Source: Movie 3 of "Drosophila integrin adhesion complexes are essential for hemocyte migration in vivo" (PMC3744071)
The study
The authors film hemocytes (fly immune cells) of the dorsal patches in living Drosophila pupae, a few hours after pupa formation (APF), and use hemocyte-specific RNAi to test what integrins and other adhesion-related proteins do in their movement.

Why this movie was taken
It shows the two control backgrounds against which the RNAi lines are compared. Left panel, y1 v1 ("yv control"); right panel, y1 sc1 v1 ("yscv control"). No wound is made. Hemocytes express GFP under the hmlΔ-GAL4 driver, shown in grey. Coloured dots mark the centres of cells selected for manual tracking, and lines of the same colour are their tracks; colours are only labels and are reused. Spinning disc confocal, 40× oil objective, one frame every 2 min. Printed clocks (h:min, apparently APF) differ by panel: left 03:25 to 03:53, right 02:44 to 03:12, so 28 min each. Scale bars 10 µm.

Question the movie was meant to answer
How do dorsal patch hemocytes behave in each control background in unwounded pupae, in position, shape and movement, and do the two controls differ?

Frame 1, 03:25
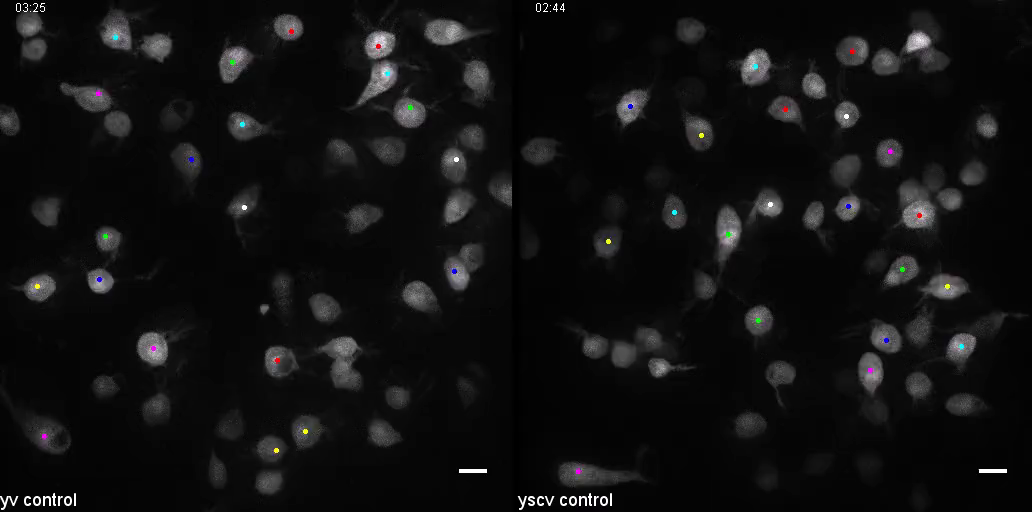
Hemocytes, mostly macrophage-like plasmatocytes, are shown here by the GFP that hmlΔ-GAL4 drives in their cytoplasm. In larvae many of them rest in patches attached beneath the epidermis. Around pupariation, ecdysone is known to make them more migratory and phagocytic (PMC3812043), which suits them to clear tissue during metamorphosis. To crawl, such a cell pushes out actin-based protrusions, grips its surroundings through integrins coupled to actin by talin and its partners, then pulls in its rear. The RNAi lines will test that adhesion machinery; these controls ask what unperturbed cells do without a wound to attract them.

At this moment both genotypes have a loose population of mostly separate cells, with a few small clusters, rather than a continuous sheet. Bodies are about 10 µm across, from round to teardrop-shaped, and many carry one or more thin processes or a tapered tail, so at least some are probably attached and polarized. Tails point in various directions, giving no hint of a shared cue. Dimmer, blurred cells probably lie at other depths. At least three yv cells, one of them unusually large, have a GFP-poor hollow, possibly a phagocytic vacuole, which hemocytes are known to accumulate at this stage (PMC3812043). The controls look alike, although the yv pupa is about 40 min older; a single frame cannot show whether cells are migrating.

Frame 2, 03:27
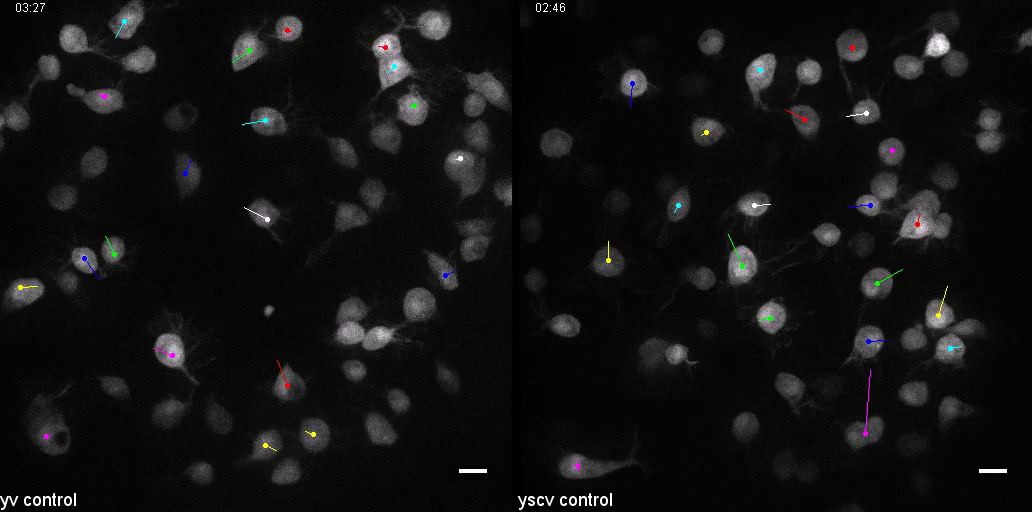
Hemocytes in both controls are moving actively without a wound: many tracked bodies shift by roughly half to one diameter in 2 min, about 3 to 5 µm/min, while others hardly move. One yscv cell is marked more than 20 µm away, which may be a real jump or mismatched neighbours. Nearby cells go in different directions, which argues against bulk hemolymph flow or tissue drift and for each cell moving on its own.

Several cells move toward the side that carried their process, including the elongated yscv teardrop, which shortens as its body advances. The thin extensions I called tails are therefore often leading. Probably the extension grips the substrate, perhaps through integrins, and actomyosin contraction draws the body after it; a yv cell moving away from its processes shows this is not universal. The large vacuolated yv cell and the long-tailed yscv cell stay nearly in place, and the hollow persists. No clear difference separates the controls yet.

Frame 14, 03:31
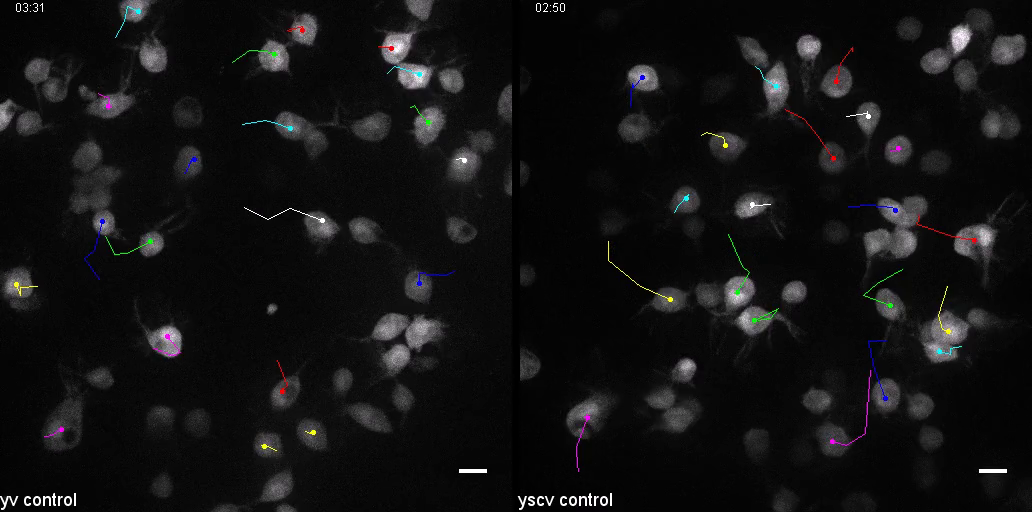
Hemocytes in both controls now show that their migration is saltatory, alternating extension, pulling and pausing. The clearest case is a yscv cell that first tapers in its direction of travel while its body advances about 6 µm. It then covers roughly 11 µm in the next 2 min and rounds up, as expected if actomyosin contraction pulls the body toward a gripped front. A nearby yscv cell moves toward its long process, while another grows one with its body almost still, so polarization can precede movement.

Cells also change direction: one yscv cell stretches with processes at both ends, then reverses, probably because competing protrusions pull against each other. Contacts are brief too, as a yscv cell leaves its cluster and travels about 20 µm to another neighbour.

The vacuolated yv cell, nearly still before, moves several micrometres with its hollow intact, so carrying that load does not immobilize it. Paths remain uncoordinated, and both controls contain runners and nearly static cells, with no clear genotype difference.

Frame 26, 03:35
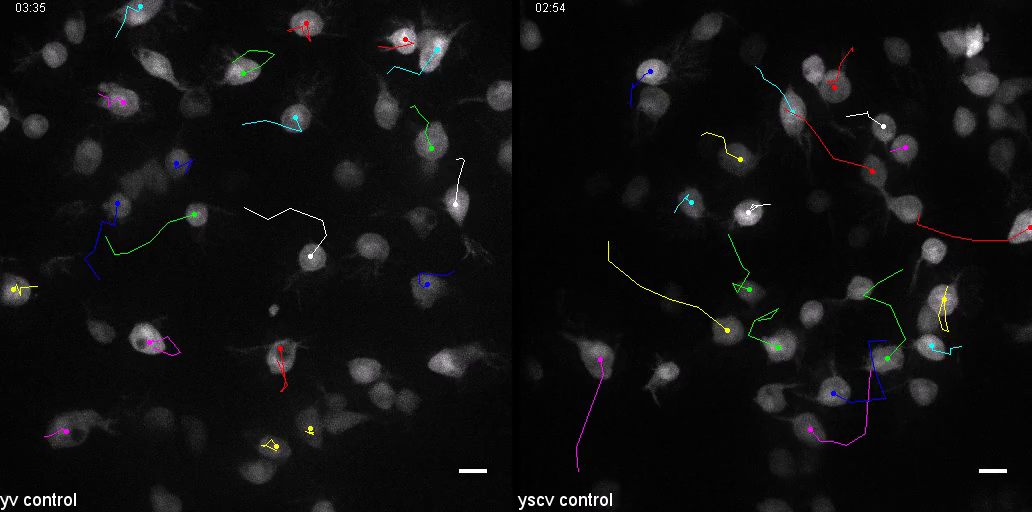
Hemocytes in both controls keep switching between resting and moving, so "static" and "runner" look more like temporary states than fixed cell types. A yv cell that had barely moved becomes teardrop-shaped and travels about 16 µm in 4 min, with splayed processes ahead of it. Another yv cell reverses by about 15 µm, mostly in the last 2 min, toward freshly visible processes. These fit a new protrusion gaining grip and winning over the old front, though the adhesions themselves are not visible.

Contacts also prove weak. A tight group of four yscv cells rearranges and then scatters, its members now separate and several bearing thin processes. Contact repulsion, known in embryonic hemocytes, could contribute, but a yscv teardrop draws up beside a neighbour and pauses there, so touching does not always drive cells apart.

The large vacuolated yv cell reshapes its extension with little net travel, so protrusion alone does not ensure translocation. Persistent runs and reversals occur in both controls, without an evident genotype difference.

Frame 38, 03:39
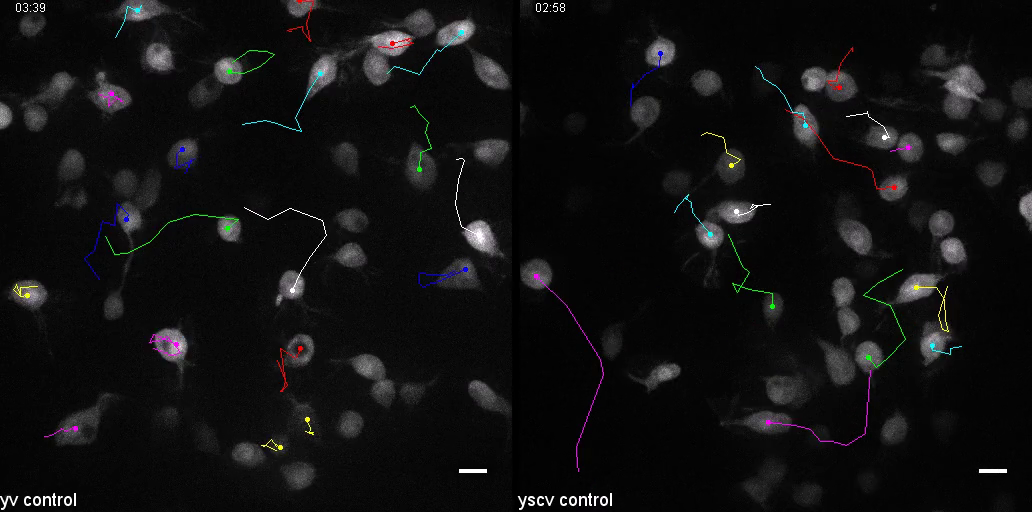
Hemocytes in both controls keep crawling in bursts, and this interval strengthens the case that a protrusion sets direction before the body follows. Several yv cells had splayed processes or a broad extension ahead of them; their bodies then travelled about 12 to 18 µm that way, one tapering behind. In one of them, the body hardly moved for 2 min while the extension spread, then advanced about 12 µm, as expected if a gripped front is followed by contraction.

The fastest yscv cell ran toward its processes, covering nearly 40 µm in 4 min before rounding up. If its identity is right, hemocytes can far exceed the 3 to 5 µm/min seen earlier, though one cell does not make a genotype difference.

One of those yv cells reaches a small GFP-positive body, about 3 µm across, that had lain almost still until now. The body meets the cell's edge, possibly early capture of hemocyte debris; no engulfment is visible yet. A medium-sized yv cell that has carried a hollow since the start now shows it as a clear ring of cytoplasm around a GFP-poor centre, so a large vacuole is likely. A second yv cell hangs on a thin strand about 30 µm long that joins it to a small neighbour.

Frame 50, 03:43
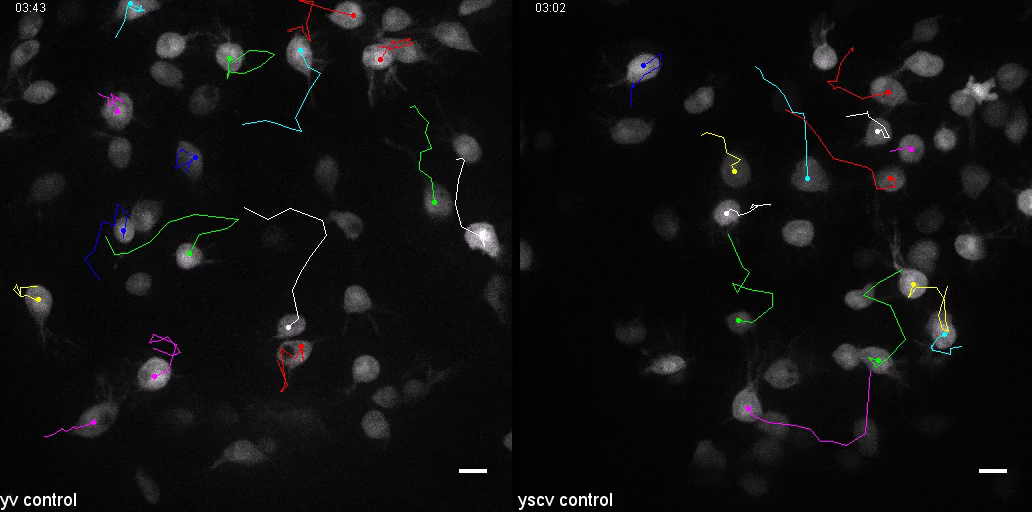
Hemocytes in both controls keep reorienting, and some build a new front before the body moves. Two yscv cells show this: one stretched along its path and another elongated cell stop, round up and send long processes roughly at right angles to their old axis while their bodies shift only a few micrometres. Probably protrusive activity switches sides once the old front loses traction.

Other yscv cells convert extension into travel. One moves about 18 µm toward long processes ahead of it; another covers about 19 µm while tapered, then broadens. In yv, a former runner doubles back about 17 µm. A bright yv cell with a hollow of its own moves about 13 µm, first toward its long process, whereas the large vacuolated cell creeps about 6 µm with its hollow still visible.

The small GFP-positive body is no longer separate: within 2 min of contact the yv cell that touched it lies over that site. Uptake of hemocyte debris is the likely reading, though the body could be hidden or carried out of focus. That cell then stops beside the ringed hollow cell, without visible engulfment between them. The strand-linked yv pair closes from about 30 to 11 µm in 2 min, as if pulled together, if its identity is right. Neither genotype clearly stands out.

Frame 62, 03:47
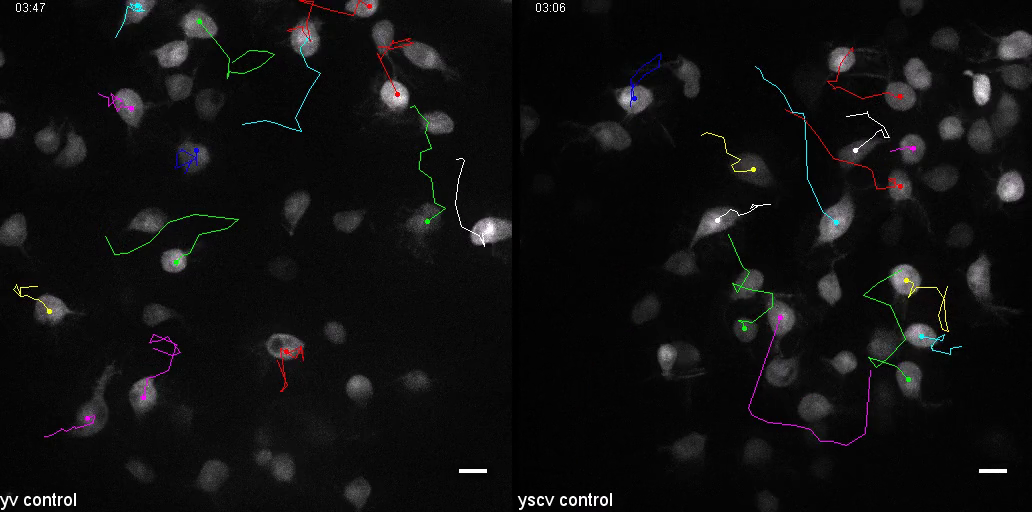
Hemocytes in both controls now show the outcome of protrusions seen forming earlier: some become tracks for the body, others are abandoned. The yscv cell that had built long processes across its old axis runs along them, about 23 µm in 2 min and then 11 µm more. A second yscv cell with an equally long front only stretches slightly, then withdraws it and rounds up almost in place. Probably the difference lies in grip or contractile pull, which the cytoplasmic GFP cannot show. In yv, a nearly stationary cell fans out processes first, then jumps about 16 µm that way, while the large vacuolated cell extends a thick arm with little body movement, its hollow fainter but not gone.

The yv cell that had stopped beside the ringed hollow cell stays for 2 min, then is no longer visible and its track ends. The hollow remains free of GFP, so a change of depth is likelier than engulfment. One yv track leaps about 31 µm in 2 min and then ends; that is either an exceptional dash or a mismatch with another small cell. The genotypes still behave alike.

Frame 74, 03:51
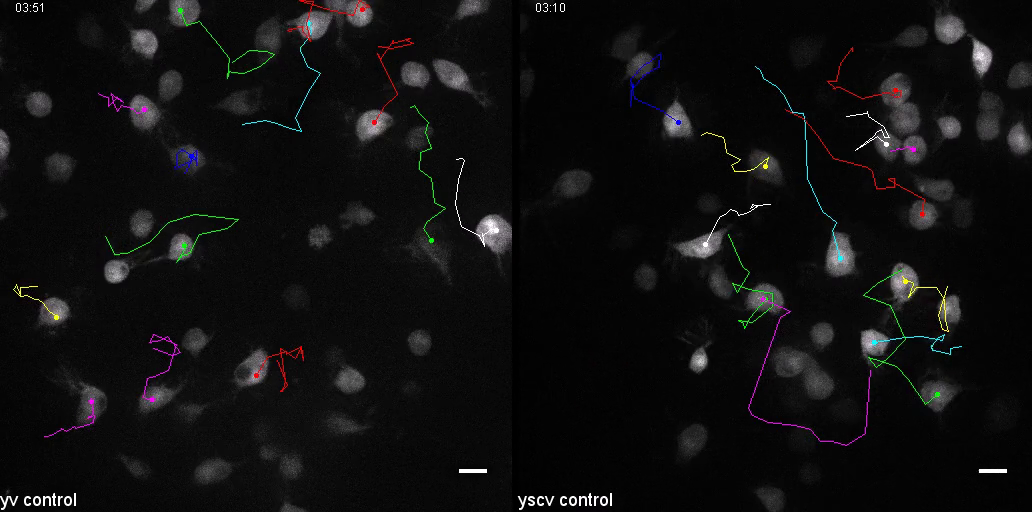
Hemocytes in both controls keep crawling in bursts, but one yscv cell now does something different: a round, solid cell throws a thin GFP-positive arc, about 10 µm wide, around a dark space at its edge, and 2 min later a GFP-poor pocket about 4 µm wide sits just inside its outline. This is what closure of a phagocytic cup around an unlabelled target would look like, although the target is unseen and a large fluid-filled fold could look the same.

Some delayed fronts also pay off. The large vacuolated yv cell, which had extended a thick arm, shifts about 3 to 5 µm toward it as the arm shortens and thin processes splay; its hollow is again distinct. A yscv cell travels about 15 µm toward fine processes already ahead of it, which fits grip followed by contraction. The ringed yv cell carries its GFP-poor hollow about 14 µm, so such a load does not stop migration.

Contact remains compatible with opposite outcomes: one yscv cell doubles back and settles against a neighbour, while others run alone for about 17 to 19 µm. Two yscv tracks end on what looks like one body, more likely overlap or mistaken identity than fusion or engulfment. Directions remain uncoordinated, and the genotypes show no clear difference.

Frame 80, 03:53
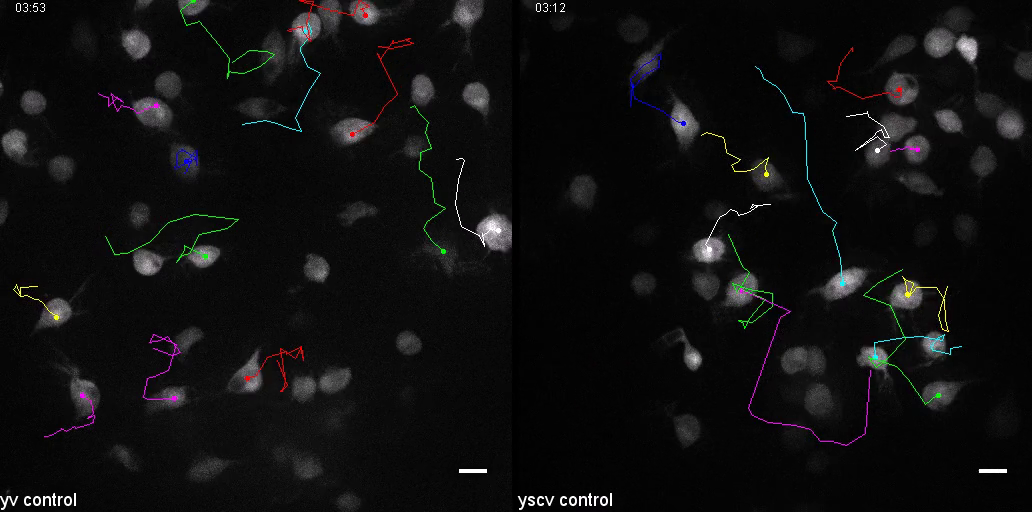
Hemocytes in both controls end the sequence still alternating pulling and repolarizing. A yscv cell advances about 5 µm toward the processes beneath it and becomes lobed, while a neighbour makes a similar move toward its own process and rounds up. The long-distance yscv runner travels about 9 µm but stretches across its path with fine processes at both ends, probably because competing fronts pull against each other. The yscv cell that had thrown an arc around a dark space now holds a sharp hollow about 4 µm across, closed off by a thin rim of cytoplasm, which strengthens the case for a newly formed phagosome or large fluid vacuole.

In yv, an untracked cell moves about 11 µm along the line of a thin extension linking it to a neighbour, which itself moves off the same way. The large vacuolated yv cell still has a darker area along one side, so its hollow probably persists.

Over 28 min, paths range from about 84 µm net (yscv) and 53 µm (yv) to nearly confined cells in both. The control pupae thus share unwounded, uncoordinated, saltatory migration. The tracked yscv cells average somewhat faster, about 2.9 against 2.2 µm/min, but with some 15 cells from one field each, at different ages, that is only a hint.

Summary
Hemocytes crawl through the unwounded dorsal region as separate cells. Probably actin-based protrusions grip the surroundings through integrins and contraction draws the body after them, though cytoplasmic GFP shows only cell shape. At 03:25 (yscv clock 02:44), both controls held loose populations of round to teardrop-shaped cells, many with thin processes. By 03:31 (02:50), cells were moving in different directions, which argues against tissue drift, and alternating bursts with pauses. Through 03:39 (02:58), several bodies followed processes already spread ahead of them, so many apparent tails were fronts; resting cells began to run and others reversed. A yscv group seen at 03:31 scattered by 03:35. Between 03:39 and 03:41 a yv cell moved over a small GFP-positive body, which was then no longer separate. Around 03:43 to 03:47 (03:02 to 03:06), some new fronts drew the body after them, while others were withdrawn. From 03:47 to 03:53 (03:06 to 03:12), a yscv cell threw a thin arc around a dark space and ended with a closed hollow, while its neighbours kept pulling, rounding and repolarizing with no shared destination.

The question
Dorsal patch hemocytes in both controls are scattered, mostly single, and switch between rounded and polarized shapes while migrating in uncoordinated bursts, in line with the random migration reported for control hemocytes from 2 h 40 min APF (PMC3812043). The movie answers this behavioural part clearly: 03:25 shows positions and shapes, 03:31 and 03:39 show active migration and reversals, and the tracks at 03:53 show the range. Net displacement reaches about 84 µm in yscv and 53 µm in yv, while some cells in each stay within about 10 µm of their start. Whether the controls differ is answered only partly. Most tracked cells overlap in speed, but yscv cells tend to go farther: about 2.9 against 2.2 µm/min (16 and 15 cells, P = 0.11), and a median of 16 against 8 µm net over the first 6 min (P = 0.04, one of four windows tested, the others not significant). One field each, hand-picked tracks, some uncertain identities and a 40 min age offset mean this cannot be put down to genotype.

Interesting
First, processes often precede body movement by about 2 min, yet some fail (03:43 to 03:47). Grip or contractility may decide which front wins. I am fairly confident of the sequence, not the mechanism. In the study's companion movie, talin (rhea) knockdown cells average about 1.4 to 1.7 µm/min against about 3 in this yscv field, which fits a need for grip. Faster imaging of F-actin, talin and myosin II in single fronts would test it.

Second, cells in both controls carry GFP-poor hollows, one yv hollow travelling about 14 µm (03:47 to 03:51), and the yscv arc at 03:49 (03:08) may show one forming. Together with the small body lost under a yv cell, this suggests that hemocytes engulf material while migrating, as is known for this stage (PMC3812043). Confidence is moderate, because the targets are unlabelled and focus affects visibility. Z-stacks with membrane, lysosomal and apoptotic-corpse markers would identify them.

Third, contacts have mixed outcomes: the yscv group scatters, other cells settle together, and two yv cells linked by a thin strand close from about 30 to 11 µm (03:39 to 03:41), with a similar linked move at 03:51 to 03:53. Contact repulsion and pulling might coexist. Confidence is low, as depth can create apparent contact; z projections in a companion yv movie show cells overlapping in depth. Two-colour mosaic labelling, volumetric tracking and laser cutting of the links would test this.

